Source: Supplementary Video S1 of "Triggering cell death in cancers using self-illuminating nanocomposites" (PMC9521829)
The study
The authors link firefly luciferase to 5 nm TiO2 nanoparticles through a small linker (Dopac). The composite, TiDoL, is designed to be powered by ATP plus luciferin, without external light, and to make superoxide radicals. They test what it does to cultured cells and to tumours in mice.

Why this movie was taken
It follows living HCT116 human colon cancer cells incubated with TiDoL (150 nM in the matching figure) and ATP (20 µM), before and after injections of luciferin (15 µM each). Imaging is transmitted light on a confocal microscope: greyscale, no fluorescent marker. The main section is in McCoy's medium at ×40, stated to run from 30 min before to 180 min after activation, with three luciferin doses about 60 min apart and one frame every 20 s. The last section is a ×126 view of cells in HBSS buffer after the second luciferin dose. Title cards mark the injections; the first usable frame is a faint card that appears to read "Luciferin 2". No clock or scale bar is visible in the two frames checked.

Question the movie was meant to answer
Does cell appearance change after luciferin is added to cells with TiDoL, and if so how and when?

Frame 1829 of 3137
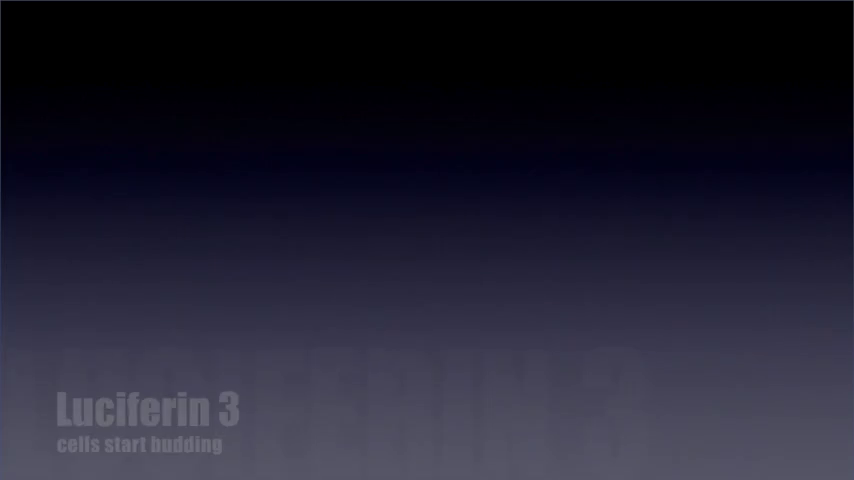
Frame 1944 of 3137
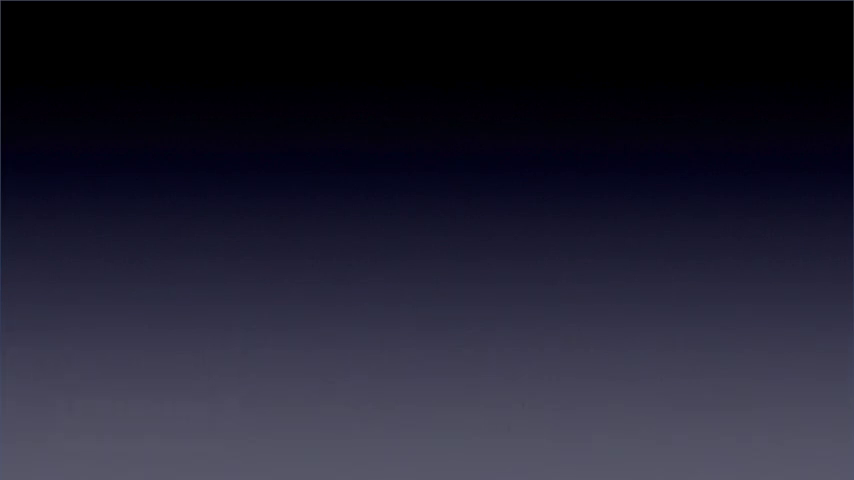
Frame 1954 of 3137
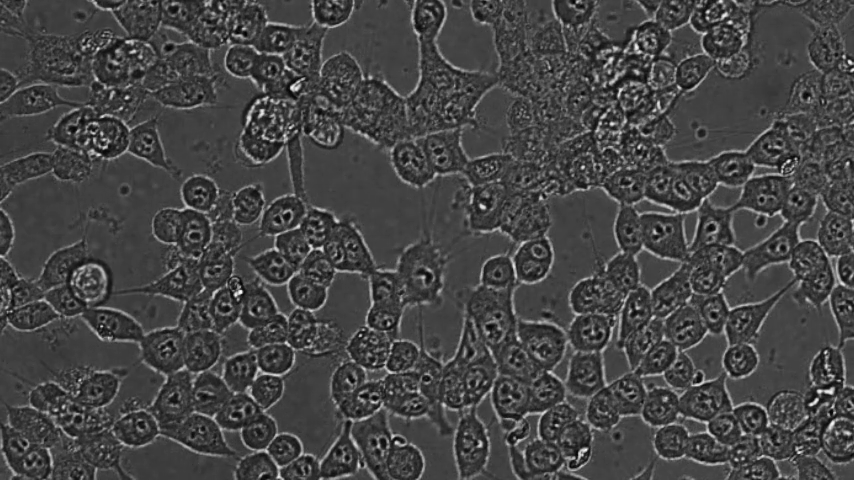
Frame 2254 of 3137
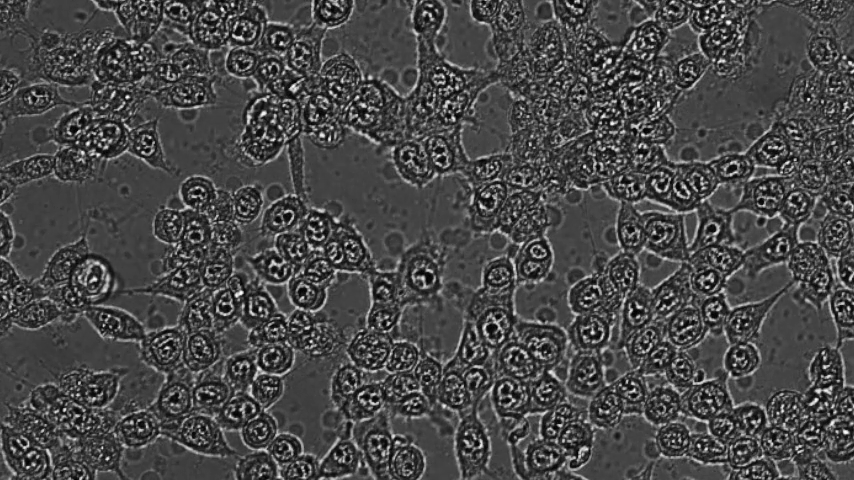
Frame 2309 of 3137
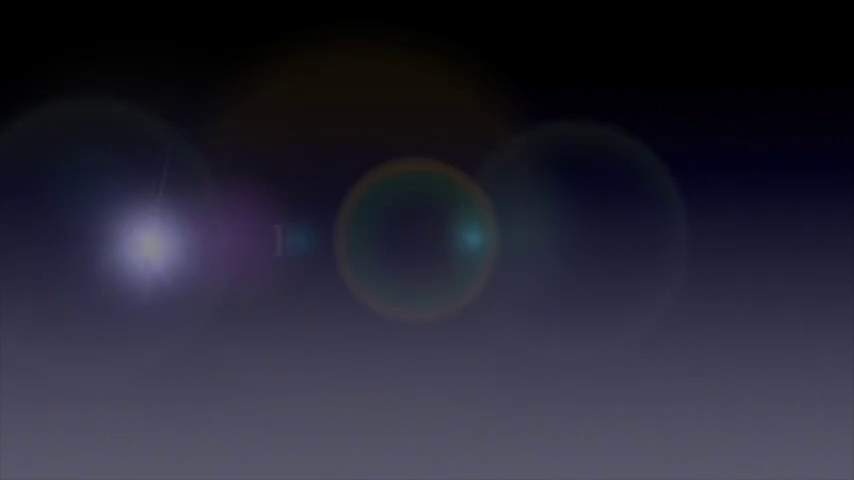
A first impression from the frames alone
Budding looks like chemical vesiculation: clear spheres leave cells that otherwise appear fixed in shape. Seen: pale thin-walled spheres appear at many margins and persist in the sampled frames, while corners, thin processes and retraction fibres barely move. Known: aldehydes and thiol-blocking agents make cells shed or hold clear plasma-membrane vesicles without cortex, while the cell body is stiffened. Inference: TiDoL oxidation, lipid-peroxidation aldehydes or oxidised catechol (Dopac) could crosslink or block thiols, stiffening the cell and releasing membrane from cortex. This would explain passive blebs together with a frozen footprint better than osmotic swelling alone, where some swelling of the cell body would also be expected. It is a guess, and severe ATP loss is the main rival.

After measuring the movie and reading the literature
Lasting balloons bud from already still cancer cells
After the last luciferin dose, long-lasting membrane balloons appear on cells that had already stopped moving, which resembles passive blebbing of dying cells more than chemical fixation, although the cause was not tested.

What cannot be tested comes first: nothing in these movies measures membrane leak, ion entry, volume, actin, thiols or crosslinking. The images can describe blebs and their order, not their chemistry.

In one x40 field, blebs appear after the third luciferin dose. Changed area in empty background rises from 0.9% to 17.7%. Of 72 new rings at frame 2053, 63 are still detected at 2305 and 3 have shrunk by 2 px or more. Cell edges meanwhile move a median 1 px with no net outward shift. The reader's description of lasting, clear spheres on fixed outlines therefore holds at this magnification. Release of spheres was not shown.

Three results change its meaning. Cells were already still in the ATP section before this dose, while they moved about 3 px per 90 frames after doses one and two. Playback rates differ, and the ATP section has no clock, but HCT116 cells in Video 2 were also nearly still before luciferin was injected. Stillness therefore cannot be assigned to the event that makes blebs. Next, internal contrast rises earlier than blebs in 19 of 20 tiles, with one tie, although refocusing may add to this. Last, at x126 in buffer 4 of 6 identifiable blebs turn granular, and at least 4 of 8 in Video 2, as the paper's Figures 2C and 4D also show.

One measurement goes against extending this last point: at x40 only 3 of 72 bleb interiors gained texture. Medium, dose and resolution differ, so filling is a claim for the high-power sections only.

I favour passive necrotic-type blebbing, at about 60%. Lasting blebs, prior stillness and later filling fit a membrane lifted from a failing cortex; the failure and the pressure are inferred. Lack of lateral swelling counts mildly against it. Fixation-type vesiculation stays possible at about 15%, as do the authors' apoptotic bodies.

The nearest paper, PMC6733836, shows that a thiol reagent makes irreversible necrotic blebs which cysteine abolishes and sucrose reduces. So thiol chemistry and osmotic growth are not opposites, and the reader's argument that stillness favours the first over the second fails.

YAMC cells show no comparable blebs by eye and keep moving, but the ring detector could not test this. Supplementary control images could not be opened.

The blebs, nuclear change and filling are already published. The counts of persistence, the order and the earlier stillness are additions, and make a new case of a known kind.

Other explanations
1. Aldehyde/thiol fixation-vesiculation (first reader), about 15%. For: 63 of 72 persistent blebs, clear interiors at x40 (3 of 72 texture), no lateral swelling. Against: stillness precedes dose 3, and even precedes luciferin in Video 2; 4 of 6 x126 blebs fill with granular matter. No carbonyl, thiol or crosslink data. A thiol trigger and osmotic growth are not alternatives: Ag+ blebs are abolished by cysteine and reduced by sucrose (PMC6733836).
2. Apoptotic bodies (authors), about 15%. For: shrinkage after doses 1-2, annexin binding, nuclear change. Against (established knowledge plus): apoptotic blebs are contractile and dynamic, whereas only 3 of 72 shrank; sampling may miss rapid cycles.
3. Dilution by repeated 60 ul injections, about 5%. Against: YAMC got the same card volume without visible blebs; different cell type. The no-TiDoL control images (S6) could not be seen.
4. Imaging light or focus, about 5%. Focus may feed the contrast lead; blebs are new objects. Authors report unimaged areas alike (S5, image not seen).

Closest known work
Nearest: PMC6733836 (opened by passages): the sulfhydryl reagent Ag+ gives irreversible necrotic blebs in U251 cells, with dye-permeable nuclei, abolished by cysteine, reduced by sucrose. Same: lasting blebs on tumour cells after chemical insult. Differs: silver, growth over about 45 min, swelling reported.
PMC3513597 (opened by passages): review of blebbing in oxidative or ATP-depletion necrosis; same proposed order, no nanoparticle.
PMC11420866 (opened by passages): vesicles made with PFA, DTT, NEM; matches the clear x40 look, not the later filling.
PMC9754625 (opened by passages): ballooning in lytic death; different cells and trigger.
PMC12401683: abstract only.
Left as new: that TiDoL blebs form on cells already still, persist in 63 of 72, and follow internal contrast.

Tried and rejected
Drift as source of rings: shifts 0.3 px or less. Lateral swelling: none; the same measure detects -0.96 and -1.08 px inward after dose 2. Filling as a general feature: rejected for x40 (3 of 72). Automatic radius search failed on two of three blebs; seeded fit on one of three. Ring detector unusable in Video 2. Patch motion 169-259 unusable, 4% matched; pre-luciferin Video 1 patches 127-217 gave 0 px, so low motion also occurs before dose 1, with unknown playback rate. Literature searches for TiO2/luciferase blebbing and peroxide blebbing found nothing closer.

